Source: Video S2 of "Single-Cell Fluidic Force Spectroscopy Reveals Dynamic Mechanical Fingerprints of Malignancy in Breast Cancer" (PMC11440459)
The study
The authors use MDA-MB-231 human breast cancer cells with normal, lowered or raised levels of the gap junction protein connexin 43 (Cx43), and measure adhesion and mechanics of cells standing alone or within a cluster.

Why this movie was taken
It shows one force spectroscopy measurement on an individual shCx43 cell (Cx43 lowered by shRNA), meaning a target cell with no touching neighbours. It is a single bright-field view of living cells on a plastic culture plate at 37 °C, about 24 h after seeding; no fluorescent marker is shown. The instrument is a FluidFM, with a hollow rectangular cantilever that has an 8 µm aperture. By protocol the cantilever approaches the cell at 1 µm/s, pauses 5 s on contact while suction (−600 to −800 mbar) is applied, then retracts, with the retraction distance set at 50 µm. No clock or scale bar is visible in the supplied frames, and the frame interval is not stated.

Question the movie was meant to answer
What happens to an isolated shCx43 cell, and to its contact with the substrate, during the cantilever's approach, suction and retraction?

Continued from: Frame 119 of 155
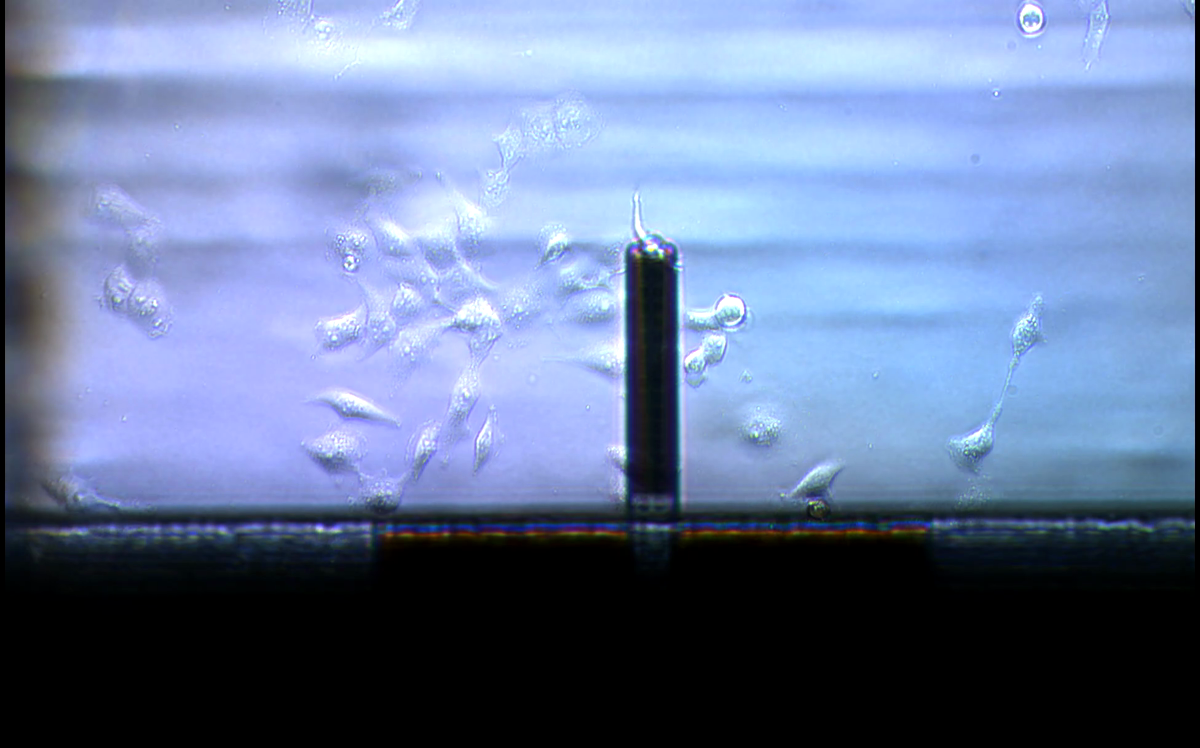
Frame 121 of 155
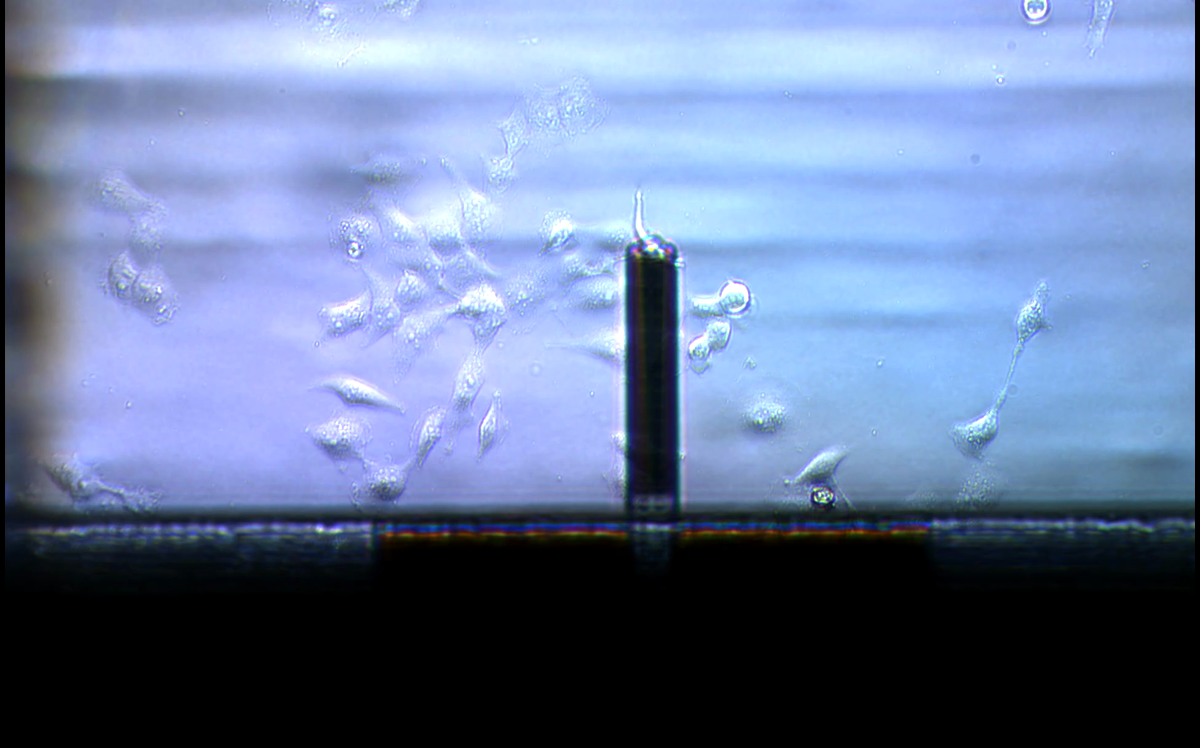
The target cell now appears almost completely uncoupled from the plastic, held at the cantilever by its body. The plate keeps sliding, mainly along the long process's outward direction, and every neighbour travels with it. The target's body stays at the aperture, and the tip of its process advances by only about a seventh of the neighbours' outward travel, compared with more than a third before.

Integrin contacts that still gripped firmly would have dragged or stretched the process, so those at its tip have probably released. A long, thin membrane tether could still slip or extend at low force without showing. The process does not recoil, so any last link probably carried little tension; its cytoskeleton and cortex seem stiff enough to hold the elongated shape for now.

The neighbours, including the weakly attached round cells and a pair joined by a slender process, keep their arrangement. Detachment thus remains confined to the captured cell. Its height above the plate, and the force that freed it, cannot be read from this view.

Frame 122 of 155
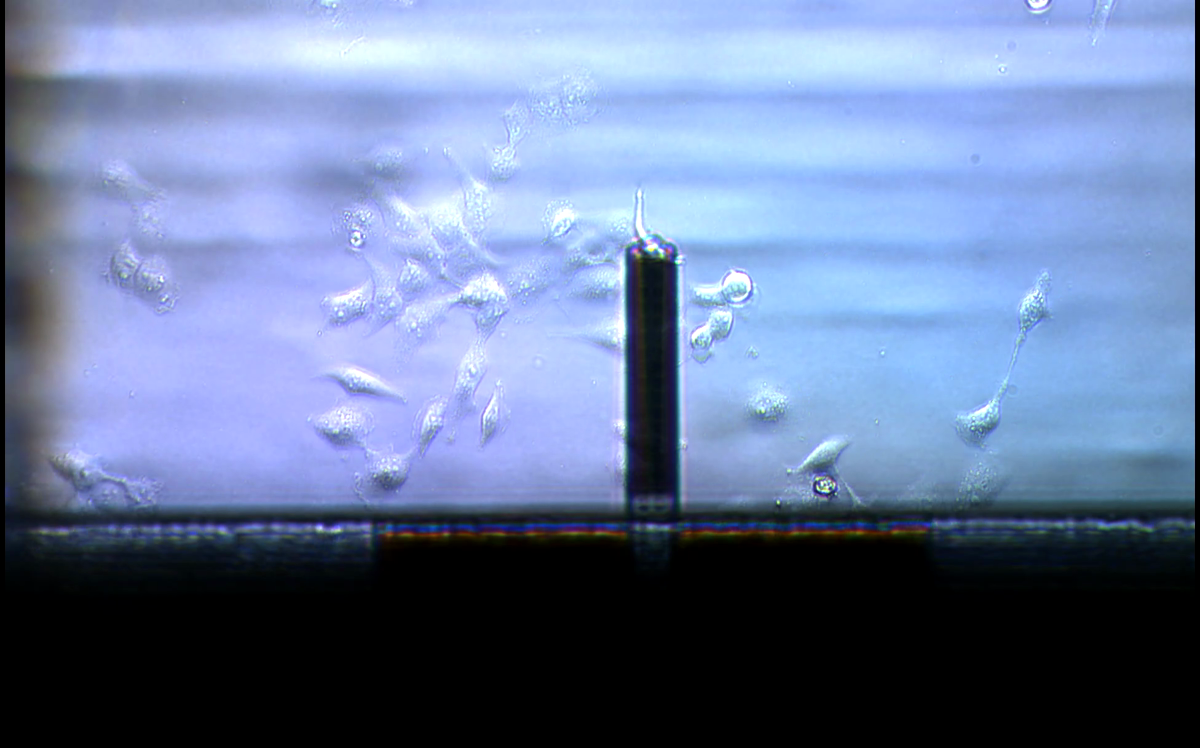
The target cell's process follows the plate only weakly now, as expected if its tip has lost firm contact with the plastic. The plate takes a large step in this single frame, again mostly along the process's outward direction, and every visible neighbour goes with it. The target's body stays at the aperture, and its process tip creeps outward by about a seventh of the plate's travel, the same small share as in the interval before.

The share has fallen from about two thirds of the slide at its start, although the plate's steps are not getting smaller. This weakens the idea that moving medium alone swung a free process, because similar flow should still deflect it as much, unless a process already lying along the flow resists it better. Integrin contacts that slipped and then let go, perhaps leaving an easily extended membrane tether, remain a good explanation.

The process stays extended without recoil, so its cytoskeleton and cortex probably hold the shape without an anchor, at least for now. The neighbours keep their spread shapes and spacing, so their own adhesions withstand the slide.

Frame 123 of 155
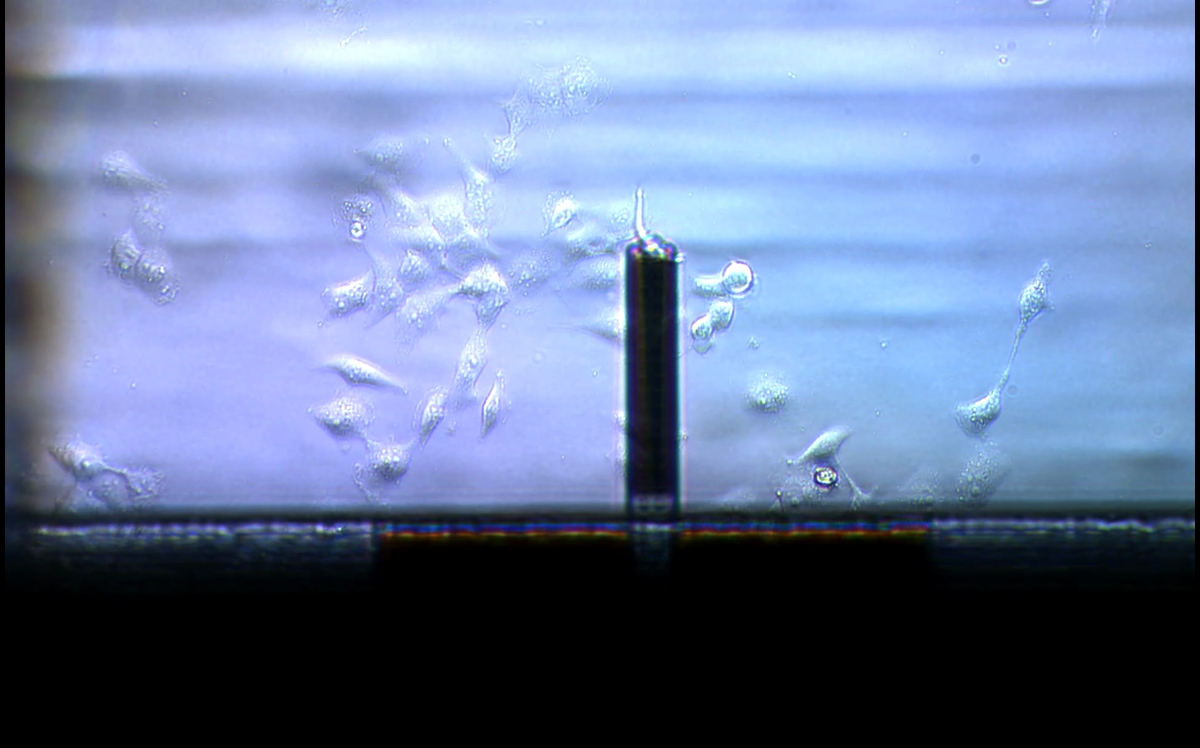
The target cell stays with the cantilever and shows no sign of being pulled by the plastic, which supports the reading that its process has come free. The plate slides again along the process's outward direction, carrying every neighbour by roughly a fifth of the visible process length. The target's body and the tip of its process stay where they were, and the process neither lengthens nor bends. An integrin contact that still bore load should have dragged the tip outward. A slack or easily extended membrane tether could remain unseen.

The process also does not retract, so its cytoskeleton probably still resists the shortening and rounding that loss of adhesion usually allows. That remodelling may simply be slower than this interval.

The neighbours keep their shapes and spacing, including the round cells beside the lever and the pair joined by a slender process. Their adhesions hold during the slide, and capture remains confined to the target.

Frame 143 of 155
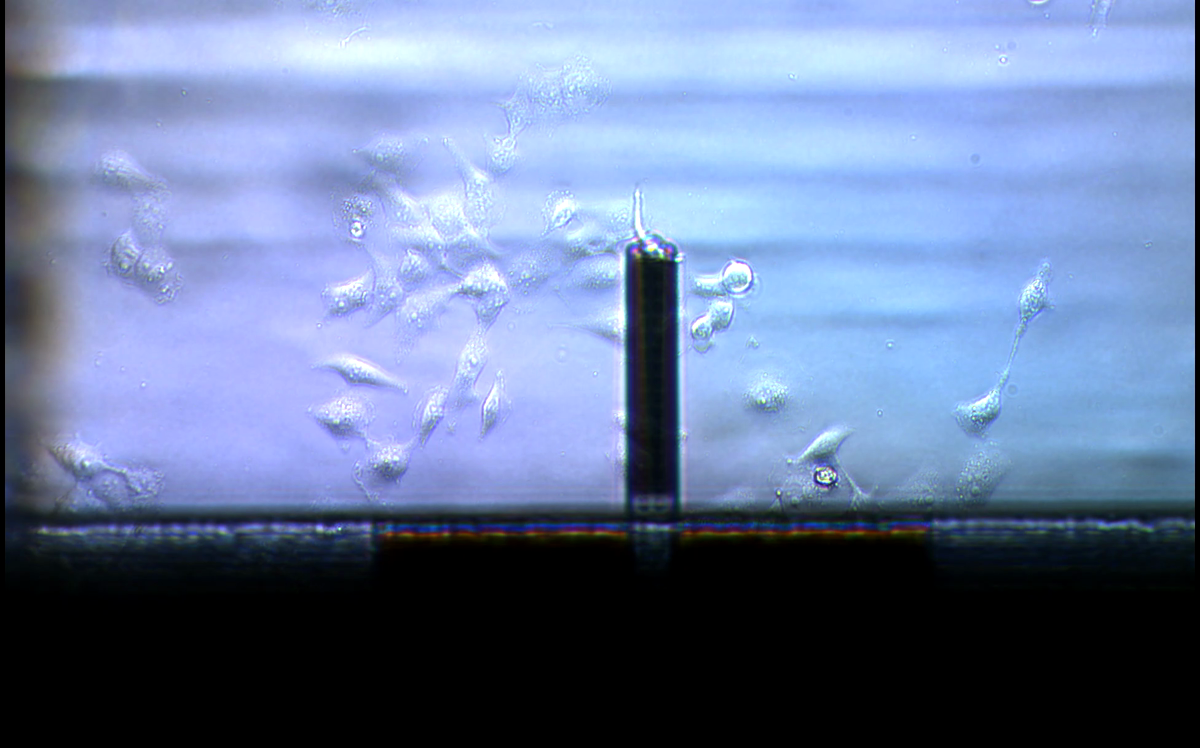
The target cell stays captured at the cantilever, and its process leans back slightly now that the plate has stopped. The neighbours hold the same positions from just after the start of the interval, so the plastic no longer tests the cell's attachment. The tip of the process drifts back toward its earlier lean by about a tenth of the distance it had swung during the slide, quickly at first and then more slowly.

This partial return is informative. Part of the swing was stored as elastic bending and is released once plate and medium come to rest, but most of the new orientation remains. A purely elastic process bent by flow should have swung back fully and soon, so the process probably behaves viscoelastically, with its cytoskeleton and cortex having yielded to the new shape. The drift back also argues against a strong, taut link to the plate, although a fine tether holding part of the lean cannot be excluded.

The cell neither slips from the aperture nor visibly rounds up, which suggests that suction or membrane adhesion to the lever still holds it. The neighbours remain spread and undisturbed.

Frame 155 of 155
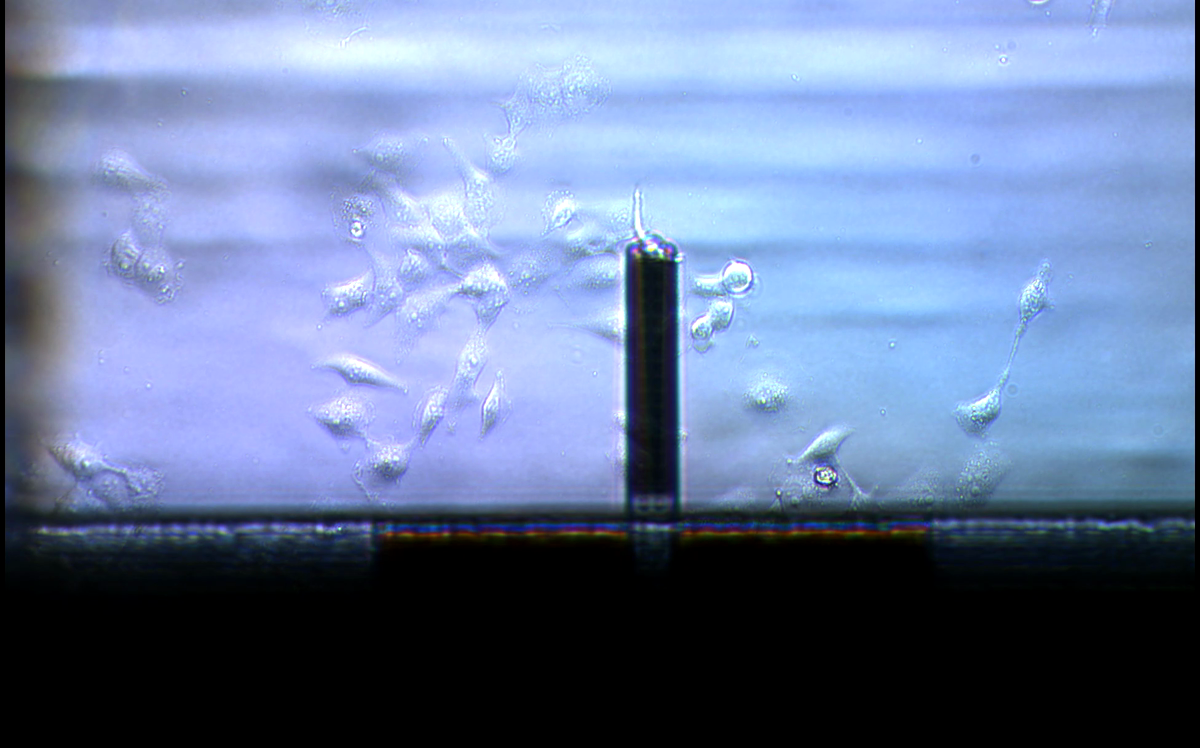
The target cell did not visibly change: its body stays at the cantilever's aperture, the slow lean-back of its process has almost ended, and the neighbours hold still on a resting plate. The cell therefore ends the movie captured and apparently intact, with no slip from the aperture and no visible rounding. Suction probably still holds its membrane and cortex, although adhesion to the lever could contribute, and the process is probably held out by a cytoskeleton that has yet to remodel. Rounding after loss of adhesion is an active, actomyosin-driven process that took about 15 minutes in HeLa cells released with Accutase at room temperature (PMC10165398), so persistence over a short recording is no surprise.

The moment of release was never seen as a snap. Both processes drew in gradually while the probe rose, and the plate's slide then exposed a separation that was already largely complete. This view alone cannot give the detachment force, exclude a fine membrane tether, or show what lowering Cx43 contributed without comparing many control cells.

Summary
An MDA-MB-231 cell grips plastic through integrins linked to contractile actin; suction and the rising cantilever oppose that grip. Times are frame numbers, since the interval is not stated. The target cell starts spread, with a long tapered process reaching beyond the lever and a thinner one on the lever's flank (frame 1). The probe rises steadily from frame 1 to about 100, as it does during retraction in the companion WT recording. Over that time the long process loses roughly a quarter to a third of its visible length, fastest before frame 63, and the thin one is drawn in to the lever by frame 83, while neighbours stay still. Their contacts were probably peeling as the body was lifted, although tilting could also shorten them in projection. When the probe stops, the shape holds to frame 113. From frame 114 the plate slides and carries the neighbours, but the target's body stays at the aperture. The tip of the long process first follows about two thirds of the slide, then a little over a third (frames 116–119), a seventh (119–122) and almost none (123), so this coupling fades. After the plate stops at frame 124 the process leans back by about a tenth of its swing, and at frame 155 the cell remains captured, its process still extended.

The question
The movie answers partly. Approach and first contact are not shown: the probe is already retracting at frame 1, judged by the same drift in the WT and Cx43D movies, where approach moves it the other way. If this rise is the full programmed 50 µm at 1 µm/s, a frame lasts about half a second. During retraction both ends of the cell draw in gradually, without a visible snap. Frames 114–123 then show best that the cell has lost effective attachment, because neighbours move with the plate while the target's body, and finally its process tip, do not. Such a sideways movement is a usual check for complete detachment (PMC12996985). When the contacts beneath the body released is hidden by the lever's shadow, and a fine tether cannot be excluded. Detachment force and any effect of lowering Cx43 require force curves and many control cells.

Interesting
1. The process stays extended to frame 155 but leans back slowly after the slide, a partial, viscoelastic-looking recovery. Its cytoskeleton may resist collapse, or remodel slowly; rounding took about 15 minutes in HeLa cells released with Accutase at room temperature (PMC10165398). I am confident of the persistence, fairly confident of the small return, and not of the cause. Actin and tubulin imaging, with latrunculin or nocodazole, would test it.

2. The process tip follows the plate at first, then progressively less until frame 123, and the thin process on the flank shifts the same way. A few slipping integrin contacts or membrane tethers could explain this, as could fluid drag. In HeLa cells, residual adhesion sites persisted after the pulling force had returned to zero (PMC10103301). Confidence is good in the change and low in its cause. Membrane and paxillin labels, side-view imaging and a matched slide with a fully lifted cell would separate these.

3. Bright, round neighbours stay on the plate during its slide. One, distant from the lever, has a central band resembling a metaphase plate (frames 1–116). Mitotic cells may keep adhesions or retraction fibres despite rounding. Retention is clear while they remain in view; mitosis is tentative. A DNA dye, integrin imaging and FluidFM on confirmed mitotic cells would test this.

